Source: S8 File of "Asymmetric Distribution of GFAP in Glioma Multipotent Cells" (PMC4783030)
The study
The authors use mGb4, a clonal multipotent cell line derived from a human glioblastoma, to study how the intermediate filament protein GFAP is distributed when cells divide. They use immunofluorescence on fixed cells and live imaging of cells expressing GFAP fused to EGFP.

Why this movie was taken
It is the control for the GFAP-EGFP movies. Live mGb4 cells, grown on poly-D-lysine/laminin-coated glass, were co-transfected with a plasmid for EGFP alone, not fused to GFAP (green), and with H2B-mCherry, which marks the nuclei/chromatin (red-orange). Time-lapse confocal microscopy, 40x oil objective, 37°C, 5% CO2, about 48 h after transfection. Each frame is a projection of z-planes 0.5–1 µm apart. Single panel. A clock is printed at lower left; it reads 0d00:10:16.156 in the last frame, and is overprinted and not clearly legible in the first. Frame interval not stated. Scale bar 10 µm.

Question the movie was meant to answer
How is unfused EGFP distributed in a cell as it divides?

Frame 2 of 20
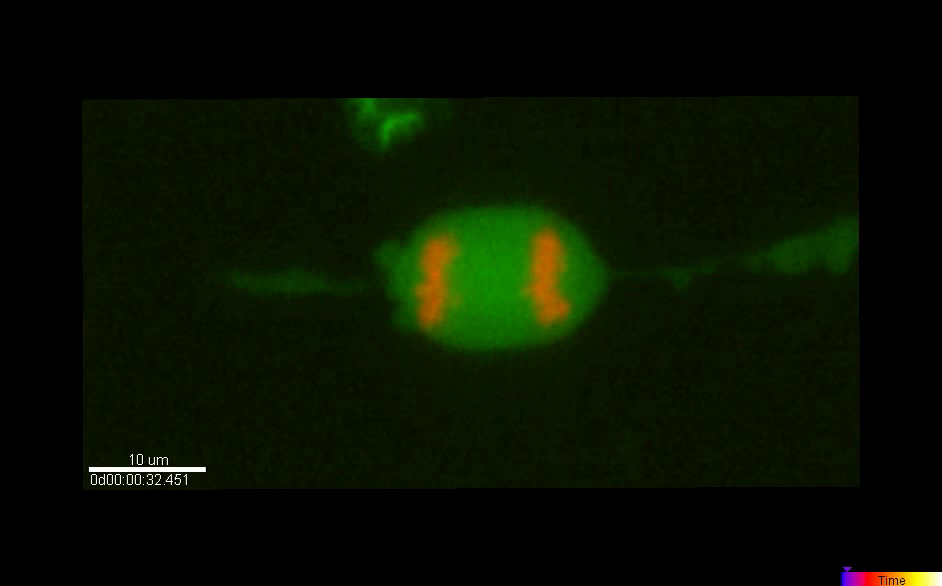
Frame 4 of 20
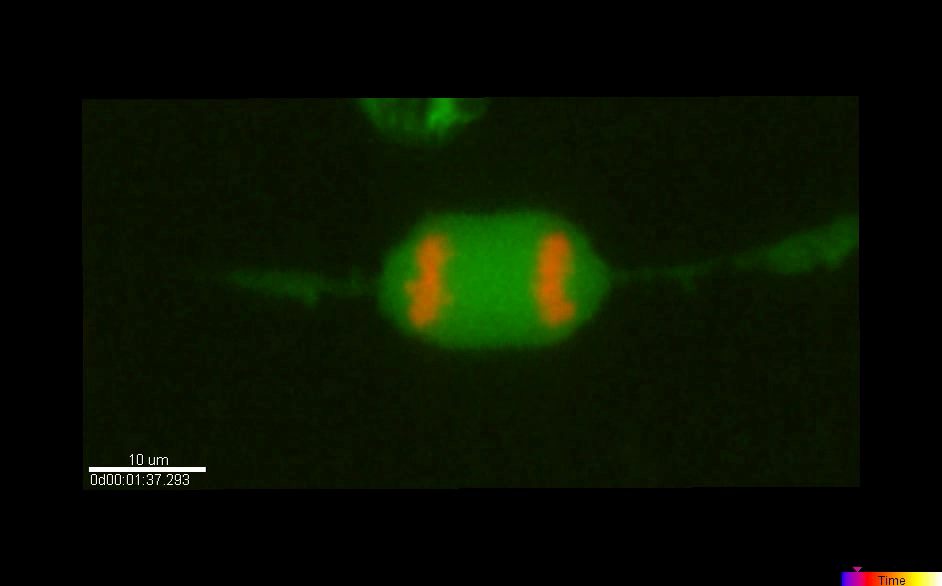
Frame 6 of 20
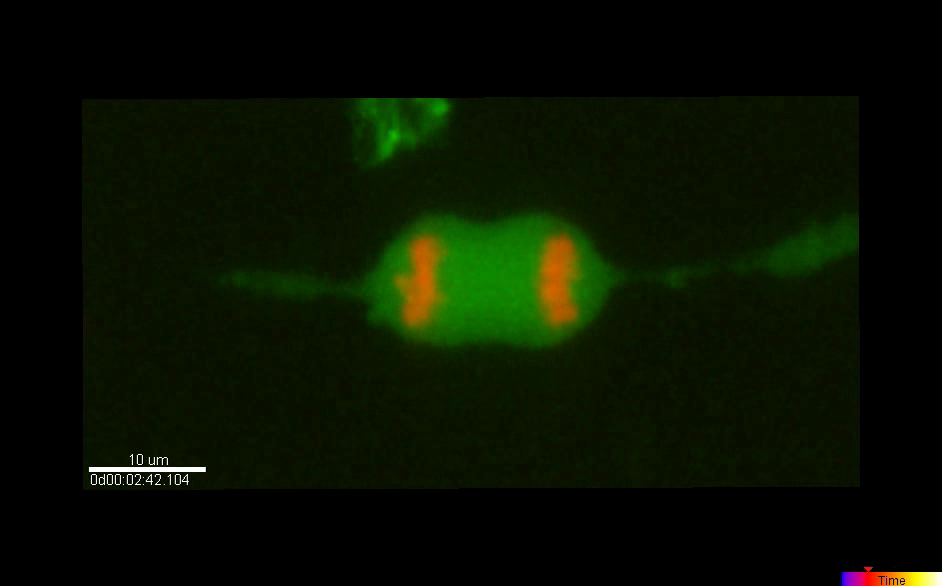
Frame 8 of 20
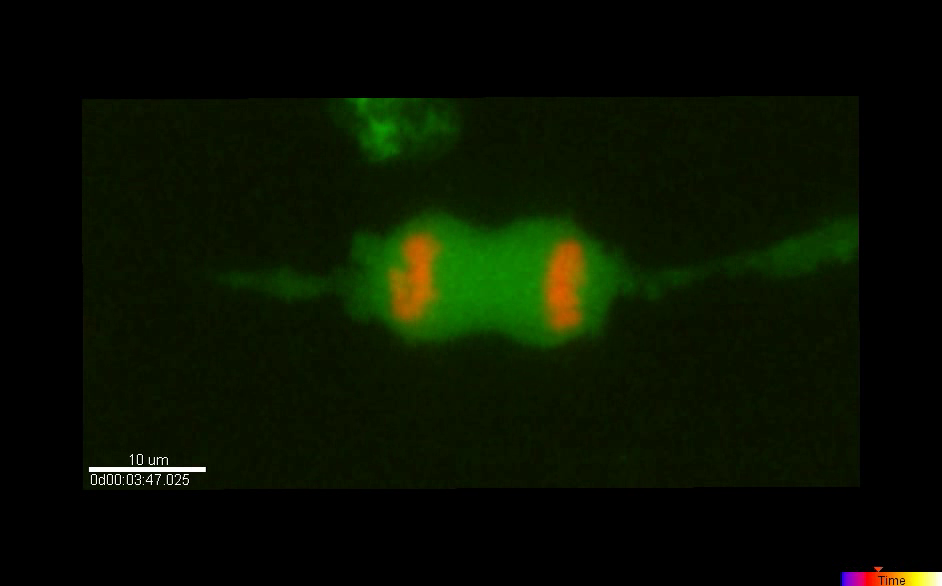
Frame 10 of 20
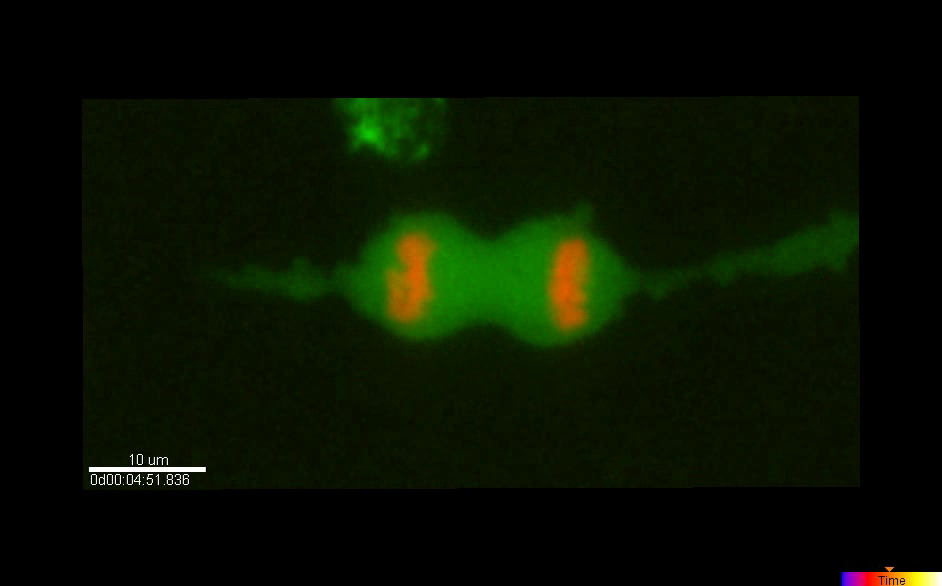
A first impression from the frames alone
Processes are thinnest next to the dividing body and refill after the furrow's fastest closure. Seen: at 0:32 both processes are dimmest and thinnest beside the body, while the long process has a thicker EGFP-filled part farther out. The thin stretches fill as division proceeds. The fastest furrow narrowing (about 5.5 to 3.2 µm) is between 5:57 and 7:01, and the largest rise in process EGFP follows between 7:01 and 8:06, when the bodies lose a few per cent. Known: dividing human radial glia also thin and then thicken retained fibres. Inference: the closing furrow may push cytoplasm into the processes; the distal thick part may instead drain back toward the body; or the daughters may be respreading along old adhesions. The lag is a single 65 s sampling step in one cell.

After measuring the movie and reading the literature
Thinned cell arms refill as the cell divides
In one dividing brain-tumour cell, two long arms that had become thin threads filled up again as the cell split in two, but the movie cannot show what drove the filling or from which end the fluid came.

What cannot be tested comes first: these files do not show which way cytoplasm moved or what drove it. That would need photoactivated EGFP, z-stacks and a slowed furrow. The claim below rests on one cell and its two processes.

Many glial and neural cells divide without fully withdrawing their long processes. This control movie, of a glioblastoma-derived cell filled with free EGFP, catches such a division from anaphase to a nearly closed furrow. It has ten real time points 65 s apart; other frames are duplicates and frame 1 is a poster image.

Both processes refill. At 0:32 the right is a thread that fades almost to background about 12 um from the body, with a thick part beyond; the left is narrowest at the junction. Over ten minutes signal per micrometre in the right process rises about fourfold and the left signal about 2.5-fold. Steady background, an unsaturated body and constant chromatin sharpness argue against focus or display changes.

The first reader's timing is right in both processes: the furrow narrows fastest at 5:57-7:01 and the largest gain comes one sample later. But filling is under way by 3:47-4:52, the body loss is too small to pay for the gain, and total projected EGFP rises 27%, so these sums are not mass measurements. "Thinnest beside the body" holds for one process of two.

In the right process the gap beside the distal swelling and the stretch touching the body fill before the middle at two thresholds; at a third the order is unclear. Simple outward pushing does not predict this. Simple drainage is not supported either, since the visible distal part gains signal. The left process, wholly in view, gains signal without tip withdrawal, which favours supply from the body there.

Of five other movies, all GFAP-EGFP, one (S6) shows a thin neck to a distal swelling that widens through division. There the body advances on the swelling while the swelling itself moves away, and the gap partly reopens later, so it supports body elongation rather than a returning swelling. S10 is suggestive only; S4, S5 and S7 do not test it.

The source paper does not discuss this; Fig 3B prints one frame with the processes visible. Thinning to varicosities and later thickening is described in human radial glia, respreading along retraction fibres is established, and poles relax before the furrow is specified. What is left as new is the finer timing against furrow width in one glioma cell. Ordinary re-expansion of retained processes is the best reading; furrow-driven pumping is possible but unsupported.

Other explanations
1. Furrow closure pushes cytoplasm outward. About 15% as main cause. For: in 2 of 2 processes the largest rise follows the fastest narrowing by one sample; the left process is wholly in view, its tip does not withdraw and it gains signal. Against: filling begins earlier; part of the right gap fills out of outward order; body loss is smaller than process gain; 1 cell, one-sample lag.

2. The distal swelling drains bodyward. About 10% as main cause. For: in 1 of 1 process with a swelling, the gap beside it fills before the middle. Against: the visible distal segment rises, 95 to 175 units; in S6 the swelling moves away from the body; the left process has no large swelling. The right process leaves the frame, so farther supply is untestable.

3. Focus, z-coverage or projection. About 5% as full explanation, but it surely distorts sums. For: total green rises 27%, red 14%. Against: gap peak rises several-fold, the shaft visibly widens, sharpness is constant.

4. Local blebs only. Against: the whole right shaft widens by 9:11. For: blebs do perturb single columns, including those used for the order of filling.

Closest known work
Nearest: PMC5290330 (opened). Human radial glia keep the basal fibre through M phase; it thins, sometimes nearly undetectable except for intermittent varicosities, then thickens after mitosis and is detectable along its whole length (12 cells). Same: retained process, thinning with swellings, re-thickening. Different: slice culture, frames every 4-6 min, one fibre kept by one daughter. LEFT AS NEW: a glioma-derived cell with two processes, 65 s sampling, and filling timed against furrow width, starting before the furrow closes.
PMC7614879 (opened): daughters respread along retraction fibres into the mother's footprint, area rising within 10 min of anaphase. Different: MCF10A cells, brightfield area, no process filling.
PMC8490981 (opened): polar actin clears and cells elongate from anaphase onset, before furrow specification; no processes.
PMC7619237 (opened): elongated cells keep protrusions through mitosis; no thinning and refilling in the passages read.
PMC7467727, PMC3832648, PMC4148660: search results only, not opened.

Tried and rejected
Body edge by column width failed: it merged body and distal process or jumped when the junction widened (L, R, len, Lproc, Rproc), so fixed positions and distances from chromatin were used. Mass balance rejected (total projected signal +27%). Fill order at threshold 1200 was inconclusive: middle 7.2 min, outer gap 6.3-7.1 min. At threshold 400, x=675 crosses early (1.8 min) because of a local bleb. S6 swelling area and width not used (red bleed-through, plateaued display); first S6 threshold failed. S6 as evidence that the swelling returns to the body was dropped: its centre moves away. Feature tracking for flow not attempted: 65 s steps, no persistent marks. Searches for a glioma report and for cytoplasm returning to processes gave nothing closer.

